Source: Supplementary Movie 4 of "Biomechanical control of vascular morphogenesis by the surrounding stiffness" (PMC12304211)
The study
The authors grow human umbilical vein endothelial cells (HUVECs) in a microfluidic chip, where they sprout in 3D into a fibrin-collagen gel and form branches with lumens. They ask how branch elongation by moving endothelial cells relates to lumen development.

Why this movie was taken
It is an example from the basic description of endothelial-only branches (no pericytes, no gel stiffening, no added pressure). It is a single-panel, label-free differential interference contrast (DIC) time-lapse of one elongating branch. The red line is the trajectory of a tip endothelial cell, tracked by hand at the centre of its nucleus; part of the track is already drawn in the first frame. The lumen is not marked by any colour or outline. The yellow clock is read as hours:minutes, 00:00 to 03:00; the methods give one image every 5 min for this type of tracking, and frames are repeated in the file. No scale bar is visible.

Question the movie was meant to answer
How does the tip cell move over time, and does its movement bear any relation to changes in the nearby lumen?

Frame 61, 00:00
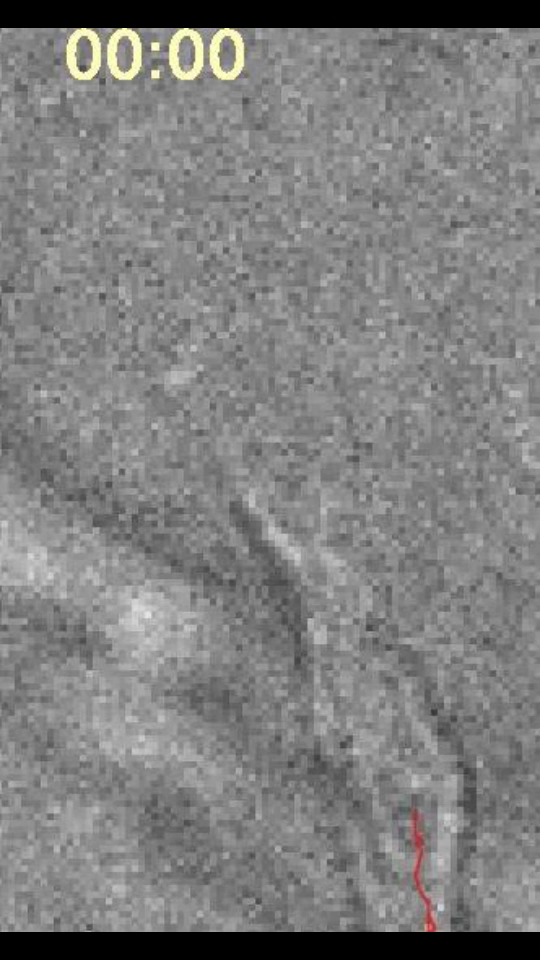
A HUVEC sprout is invading a fibrin-collagen gel, led by a tip endothelial cell that extends protrusions into the matrix while the cells behind it keep the branch continuous. In sprouts generally, tip cells pull on matrix fibres through integrins and actomyosin and clear a path with surface proteases, with VEGF and Notch signalling biasing which cell leads; endothelial cells can also overtake one another, so the lead position need not be permanent. Behind the front, cells polarise, separate their apical faces and open a lumen, which fluid pressure can help widen. The experiment asks whether the tip cell's movement is tied to that lumen's changes or proceeds independently of it.

At the start the branch is already elongated and polarised: its body narrows into a slender process reaching into gel that shows no other cell near the front. The tracked nucleus lies well behind that process, in the wider part, so the cell probably stretches a long way ahead of its nucleus. Its earlier track runs along the branch axis toward the tip, showing that it was already advancing. The paired DIC edges around the nucleus outline the branch, but I cannot tell lumen from cell body here. The blurred structure alongside is probably another branch out of focus.

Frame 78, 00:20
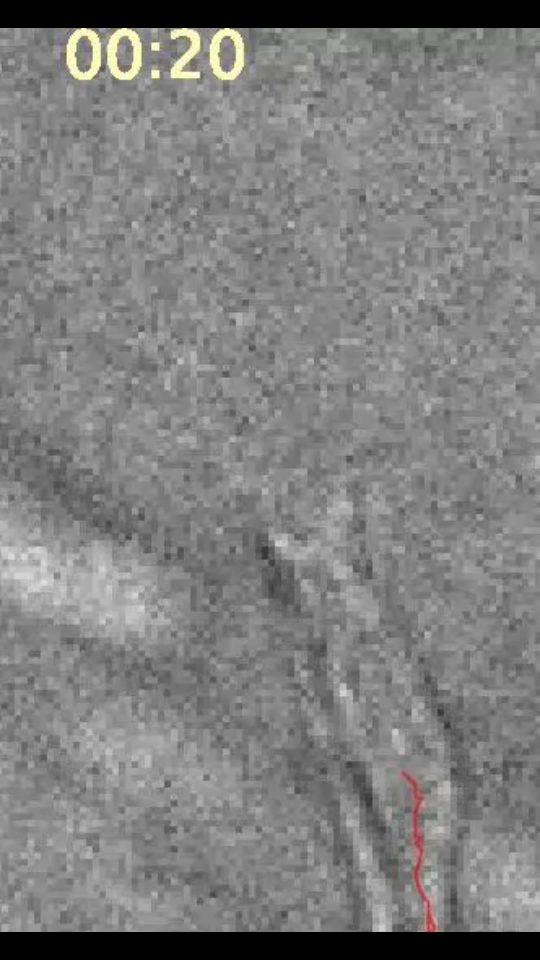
The tip cell is remodelling its front while its nucleus moves forward. The slender leading process persists for about ten minutes, then pulls back by 00:15, and by 00:20 the front is blunter, with a second short projection beside the first. The nucleus meanwhile advances in uneven steps, with almost no gain between 00:05 and 00:10, and ends with a slight turn toward the side of the original process. Nucleus and leading edge therefore move in opposite directions, so nuclear progress is not simply protrusion growth.

Probably the old process lost its grip on the fibres and actomyosin withdrew it, while Rac- or Cdc42-driven actin assembly tried a new direction; contraction could also help draw the nucleus forward. A small focus change could exaggerate the retraction, since fine detail fades in the gel too.

Beside and behind the nucleus, paired parallel edges along one flank sharpen by 00:10 and run back down the branch. Other label-free branches in this study show lumens trailing the tip nucleus with this same paired-edge look, so a narrow trailing lumen is the likeliest reading, though overlapping cell margins remain possible. Its width does not clearly change while the nucleus advances.

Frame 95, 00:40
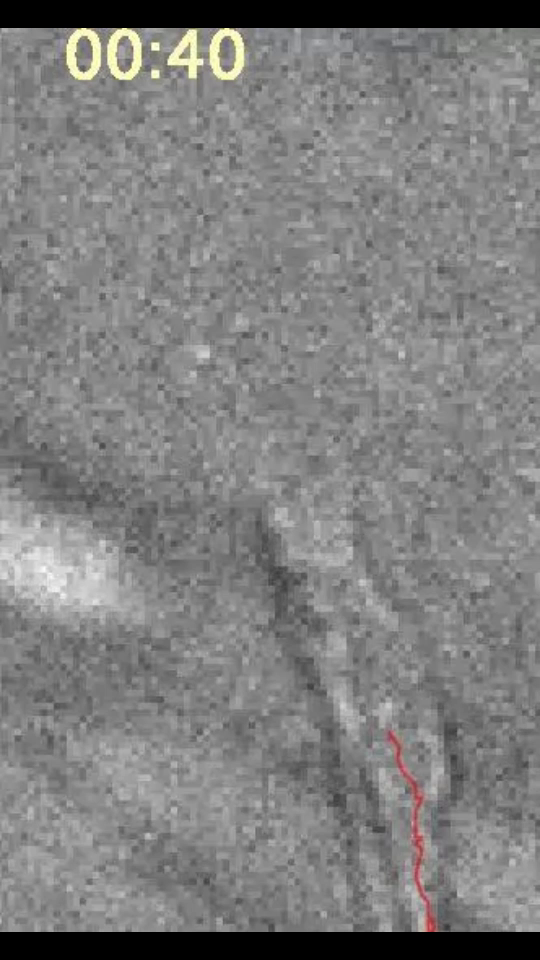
The tip cell is now carrying its nucleus forward inside a front that hardly advances. The nucleus makes three similar steps between 00:20 and 00:35, then pauses to 00:40. Its path keeps the turn seen earlier and runs along the branch's slanted axis. The front stays blunt and two-cornered: the corner on the original process's side creeps slightly ahead while the other projection fades. The nucleus therefore closes some of the distance to the front, and the opposite movement I described earlier was temporary.

This suggests a cycle in which the cell secures its front, then hauls its bulk up. Actomyosin contraction and microtubule motors acting on the nucleus through LINC complexes could drive it, though the movie does not show these forces.

The flank on the original process's side becomes a more continuous edge by 00:35, perhaps a straightened cell margin or a focus shift. I see no clear widening or narrowing of a lumen, so the steps and pause cannot be linked to one.

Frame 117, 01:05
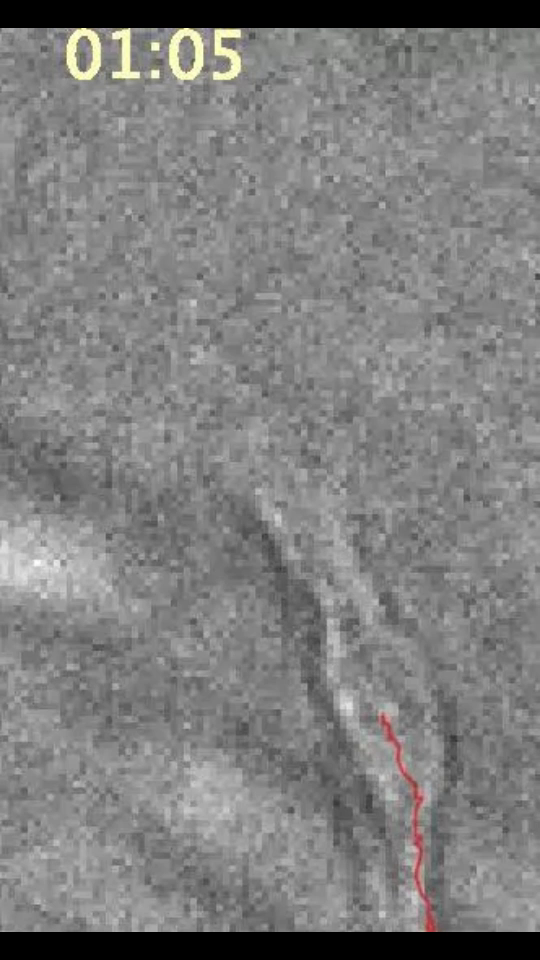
The tip cell is still moving its nucleus forward, but more slowly, while its body takes on a clearer spindle shape. The pause noted at 00:40 lasts until 00:45; the nucleus then takes small steps to 01:00 and stalls again by 01:05, its heading unchanged. The front's main margin makes no sustained gain. Faint strands appear ahead of it from about 00:55, and by 01:05 they line up on the original process's side, so the cell is probably probing that direction again, though they are barely above the noise.

Just ahead of the nucleus the two flanks draw closer, leaving a narrow neck in front of a rounded, wider region. This fits a bulky nucleus and cell body behind a thinner leading part, and squeezing the nucleus through such a neck could explain the slowing, though that is a guess.

The rounded outline might instead include the lumen's forward end. DIC cannot separate these here, so I would not call it lumen expansion or link it to the nuclear steps.

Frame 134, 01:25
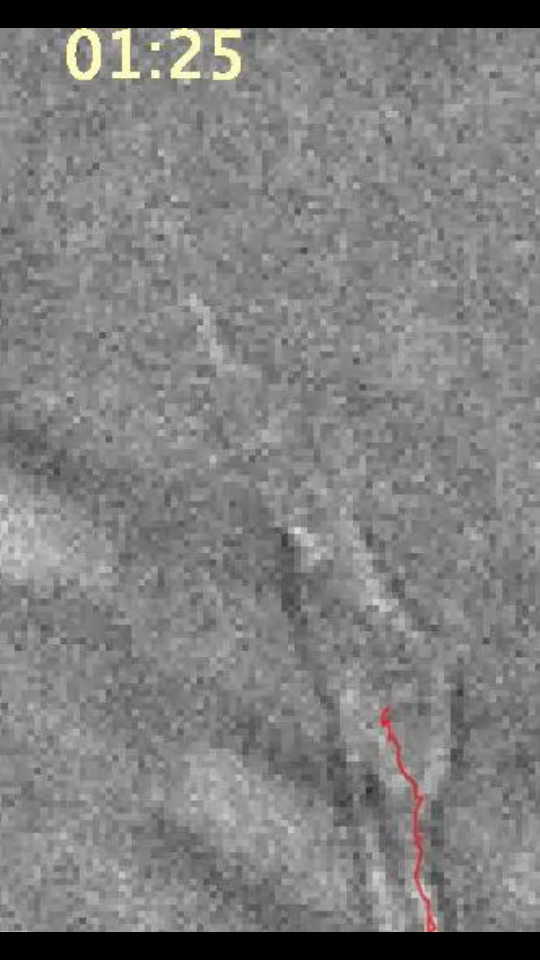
The tip cell has parked its nucleus while it rebuilds a long leading process, reversing the pattern of 00:20–00:35, when the nucleus moved and the front hardly did. From 01:05 to 01:20 the tracked point only jitters in place, and at 01:25 it makes a tiny step with a slight turn, within hand-tracking error. The faint strands I doubted earlier are real: by 01:10 they run continuously from the body, and by 01:20 they are a distinct thin process on the original side. Its far end barely moves, so it is probably anchored to matrix fibres rather than still lengthening. By 01:25 its middle fades, through thinning or focus.

Holding the nucleus still while the front tests its grip would fit the extend-then-haul cycle, but no haul has followed yet.

The neck ahead of the nucleus looks somewhat wider at 01:20–01:25, though its flank also loses contrast. Cell spreading, a lumen or defocus could each explain this, so lumen change remains unproven.

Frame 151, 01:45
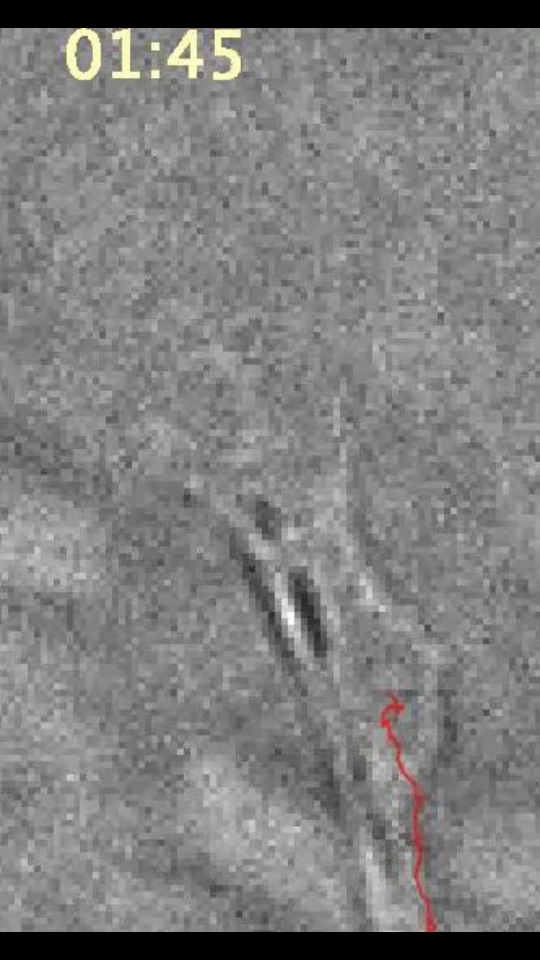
The branch widens ahead of the tip cell's nucleus while the cell loses its long process without hauling its nucleus forward. The process's outer part persists to 01:35, then shortens and fades, and is barely traceable by 01:45, so the anchorage I suggested was at best temporary. By then the front is forked, with one short projection on each side, as if actin-driven probing had been split between two directions. The nucleus swings sideways by 01:30, hovers to 01:40 and turns slightly forward by 01:45, gaining almost nothing along the branch.

Between 01:25 and 01:40 the flank on the original process's side shifts outward and the opposite one also gives a little, leaving the branch there roughly a third wider than at 01:15. Inside the outward-moving flank, a narrow spindle-shaped structure emerges from 01:35 and sharpens in place; the opposite flank does not sharpen with it, so a general focus change is unlikely to explain it alone. A slit-like fluid space opening and pushing the wall outward fits both changes, but a thickened, overlapping cell margin or a second cell rising into focus remains possible. If it is early lumen, it appeared while the nucleus was stalled.

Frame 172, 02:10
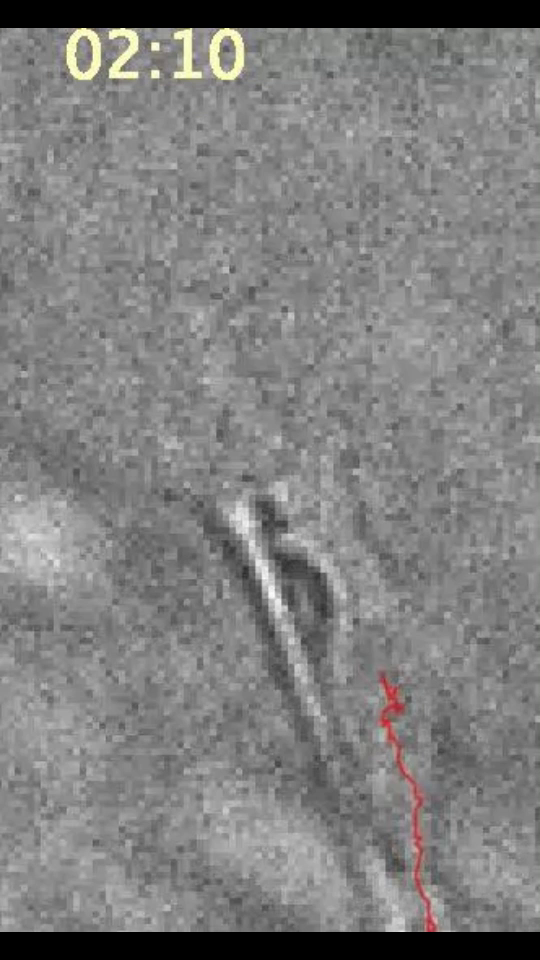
The branch inflates a compartment ahead of the tip cell's nucleus, and the nucleus first advances toward it and then backs away. The narrow structure from 01:45 broadens by 01:55, lengthens toward the rear by 02:05, and by 02:10 bows inward into a rounded pocket. Its outer edge stays straight, so most of the late swelling goes inward, toward the nucleus's side of the branch, and the branch as a whole stays wide.

A fluid space inflating against a stiffer outer wall would look like this. In another endothelial-only branch of this study, oval spaces open near the tip and join into one channel within about half an hour, which strengthens the lumen reading; a large vacuole, or a second cell's body rising into focus, remains possible. The opposite flank fades from 01:55, so a focal change may contribute.

Between 01:45 and 01:55 the nucleus resumes its advance, about as fast as from 00:20 to 00:35, although the front's projections weaken. By 02:05 it has given back most of that gain and then hovers. The reversal coincides with the pocket's bowing inward, as if the swelling took up room ahead of the nucleus; that cause is a guess, and hand tracking is less certain while the nucleus is blurred.

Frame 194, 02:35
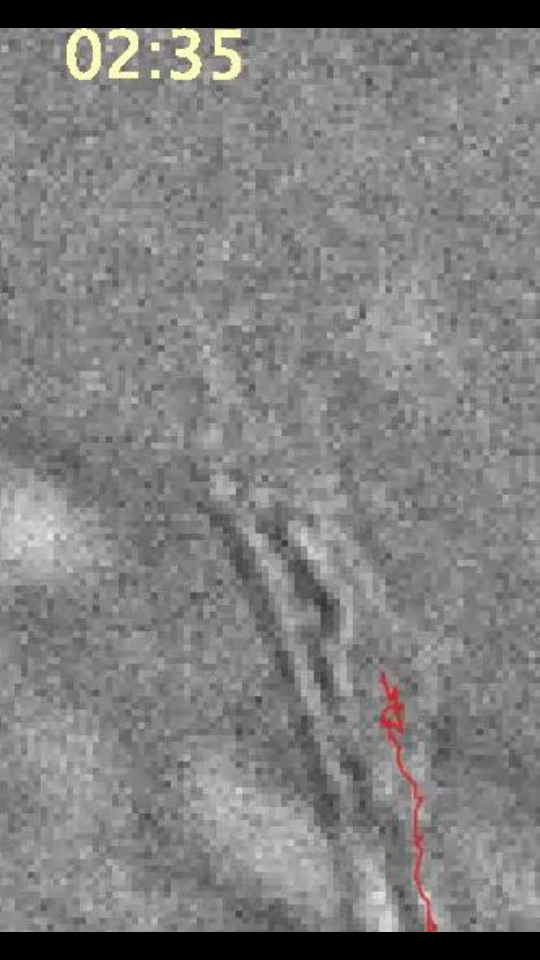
The tip cell's nucleus retreats toward the branch base just after the pocket ahead of it reaches its greatest width. It hovers to 02:15, then drops back by 02:20 to roughly where it stood at 00:40, losing over 40 per cent of the ground between its 00:00 position and its furthest point, and it stays back there to 02:35. Endothelial cells that advance and then turn back have been tracked in aortic sprouts (PMC6594931), so a reversal need not mean the cell is failing.

The pocket stays rounded to 02:15, slims by 02:20, and at 02:25 appears pinched into two lobes along its length. By 02:35 the clear space is a slender, uneven slit, yet its inner wall has hardly moved and the branch remains as wide, so this is reshaping more than collapse. In zebrafish, junctional actomyosin pulses make luminal pockets alternate between expansion and constriction (PMC11564304), and something similar could pinch this one; a vacuole or some defocus remains possible, because the once-straight outer edge weakens and bends forward from 02:25.

If the pocket is lumen, its peak was followed within minutes by the retreat, which is what expansion opposing forward movement would produce; a shared cause would look the same. Faint strands ahead of the front at 02:15 and 02:35 suggest weak probing without a secured extension.

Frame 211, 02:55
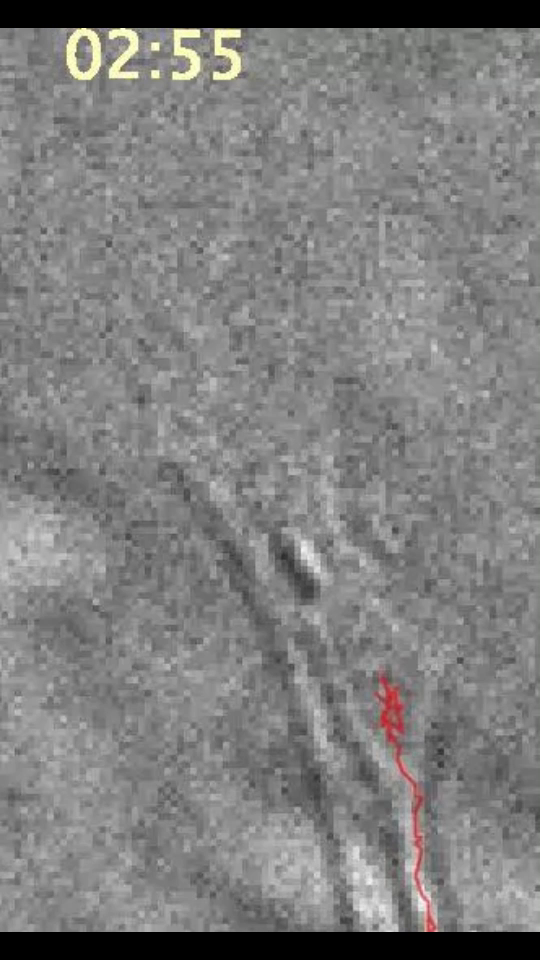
The tip cell's nucleus moves forward again while the branch divides its pocket. The slit left at 02:35 splits by 02:45 into a forward and a rear piece, and by 02:50 the forward piece has shortened into a compact, sharply refracting oval that persists to 02:55. The rear piece thins into a narrow space that runs back alongside the nucleus, bounded by paired edges by 02:55. If this is lumen, the walls probably met midway and trapped fluid in an isolated remnant; the oval's discreteness would also suit a vacuole.

Farther back, the compartment trailing beside the nucleus's earlier path opens into a funnel: its bright core is about twice as wide as in the first 20 minutes and its walls stand farther apart. That is probably the established lumen widening toward the tip, though a blurred neighbouring branch close by may add brightness.

The nucleus regains roughly half of its lost ground by 02:55. Its recovery accompanies division of the space ahead and widening of the space behind, so the position of a lumen relative to the nucleus could matter more than its size alone; one branch cannot test that. The outer flank's leading end extends and bends outward from 02:45, so the front on the original process's side resumes modest spreading.

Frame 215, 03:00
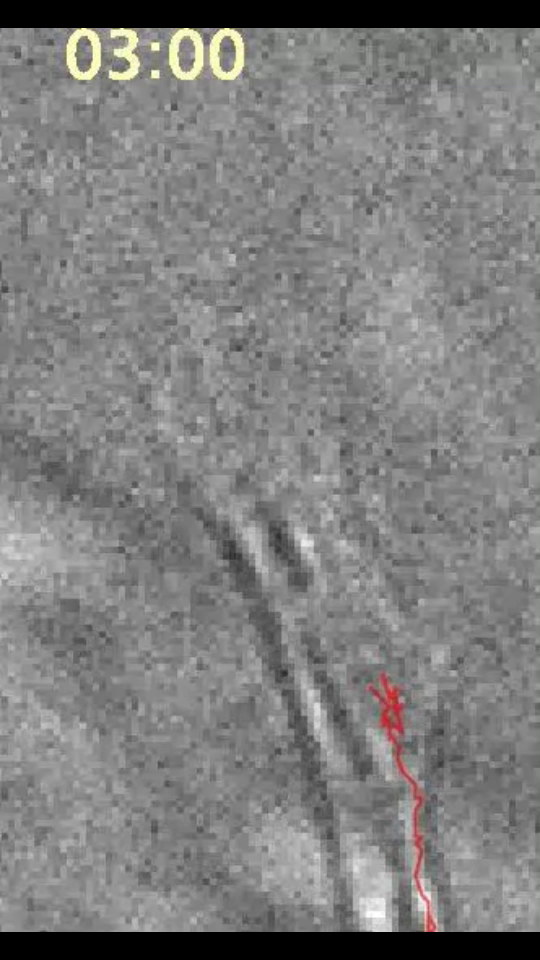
The branch keeps three distinct spaces around a tip cell whose nucleus is edging forward again. The forward oval stretches toward the tip by 03:00, so it is not a fixed, sealed remnant; a deformable vacuole or a fluid pocket squeezed along the branch axis would both fit. Alongside the nucleus, the paired edges become more continuous, favouring a real narrow space or cell boundary over noise, but both flanks sharpen together, so focus probably contributes. The funnel-shaped compartment behind stays wide, and no open link joins it to the space beside the nucleus. The outer flank's leading end gains nothing further, so the spreading I noted at 02:55 was not sustained.

The nucleus shifts a little forward and toward the space beside it, having recovered most of its retreat. Over three hours it advanced mainly in the first hour, stalled, made a short second advance, turned back as the pocket ahead swelled, and returned after that pocket was divided. This order fits expansion ahead of the nucleus opposing its movement, but the stall from 01:05 began before any pocket was visible, and one unmarked lumen cannot establish cause.

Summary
An endothelial sprout advances as its tip cell probes the gel, grips fibres and moves its bulk forward, while cells behind open a lumen; those mechanisms come from other work. Here the tip cell's nucleus advanced in uneven steps for 40 minutes while the front retracted by 00:20 and then barely moved; the nucleus slowed to 01:05 and stalled. During the stall the cell extended a slender process (01:05–01:20) and lost it by 01:45. From 01:25 the branch ahead of the nucleus widened by about a third, and from 01:35 a narrow compartment appeared there, swelling into a rounded pocket by 02:10. The nucleus made a short second advance (01:45–01:55), stepped back by 02:05 and by 02:20 had retreated to roughly its 00:40 position. The pocket was pinched from 02:25 and divided by 02:45, while a trailing compartment behind the nucleus widened and the nucleus recovered most of its lost ground by 03:00. The pocket may be lumen, a vacuole, cell margins or a second cell; unlabelled DIC cannot tell them apart, and focus drift may contribute.

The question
The movie answers this partly. The tip cell's movement is not steady: it advances, stalls, briefly advances again, reverses and recovers, and the tangled end of the track hides a real backward excursion. If the pocket is lumen, the reversal began as it bowed inward (01:55–02:10), the largest retreat followed its peak width (02:15–02:20), and forward movement returned as it was divided (02:35–03:00). That order fits lumen expansion ahead of the nucleus opposing its advance, in line with the authors' report that imposed lumen and branch expansion inhibits forward movement. The match is incomplete: the stall from 01:05 preceded any visible pocket, and the nucleus still advanced while the pocket first broadened. During the main advance a probable narrow lumen trailed the nucleus without clear change. One unmarked branch cannot separate cause from coincidence.

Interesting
First, the tip cell's front and nucleus move out of phase: the nucleus advances while the front retracts or holds, stalls while a process extends, and advances again after that process is lost. This could mean anchorage and nuclear transport are separately controlled. I am fairly confident of the mismatch, not its cause. Labelled actin and nuclei, with LINC disruption or myosin inhibition, would test it.

Second, the nucleus turns back as the pocket ahead of it peaks, then recovers as the pocket divides. Luminal pockets pulse between expansion and constriction in zebrafish (PMC11564304), so swelling could block the way or a shared contraction could drive both. My confidence in the reversal is fairly high, in the pocket being lumen moderate, in a causal link low. Membrane and apical markers, with dextran perfused through the lumen, would test the pocket's identity, and controlled pressure changes the link.

Third, probing repeatedly returns to the original process's side (00:00, 01:05–01:20, weakly at 02:15 and 02:35). Earlier protrusions may have left aligned fibres or a degraded track. Confidence is low to moderate, since several strands are faint. Fibre reflection imaging, protease inhibition or laser cutting of fibres would test this.

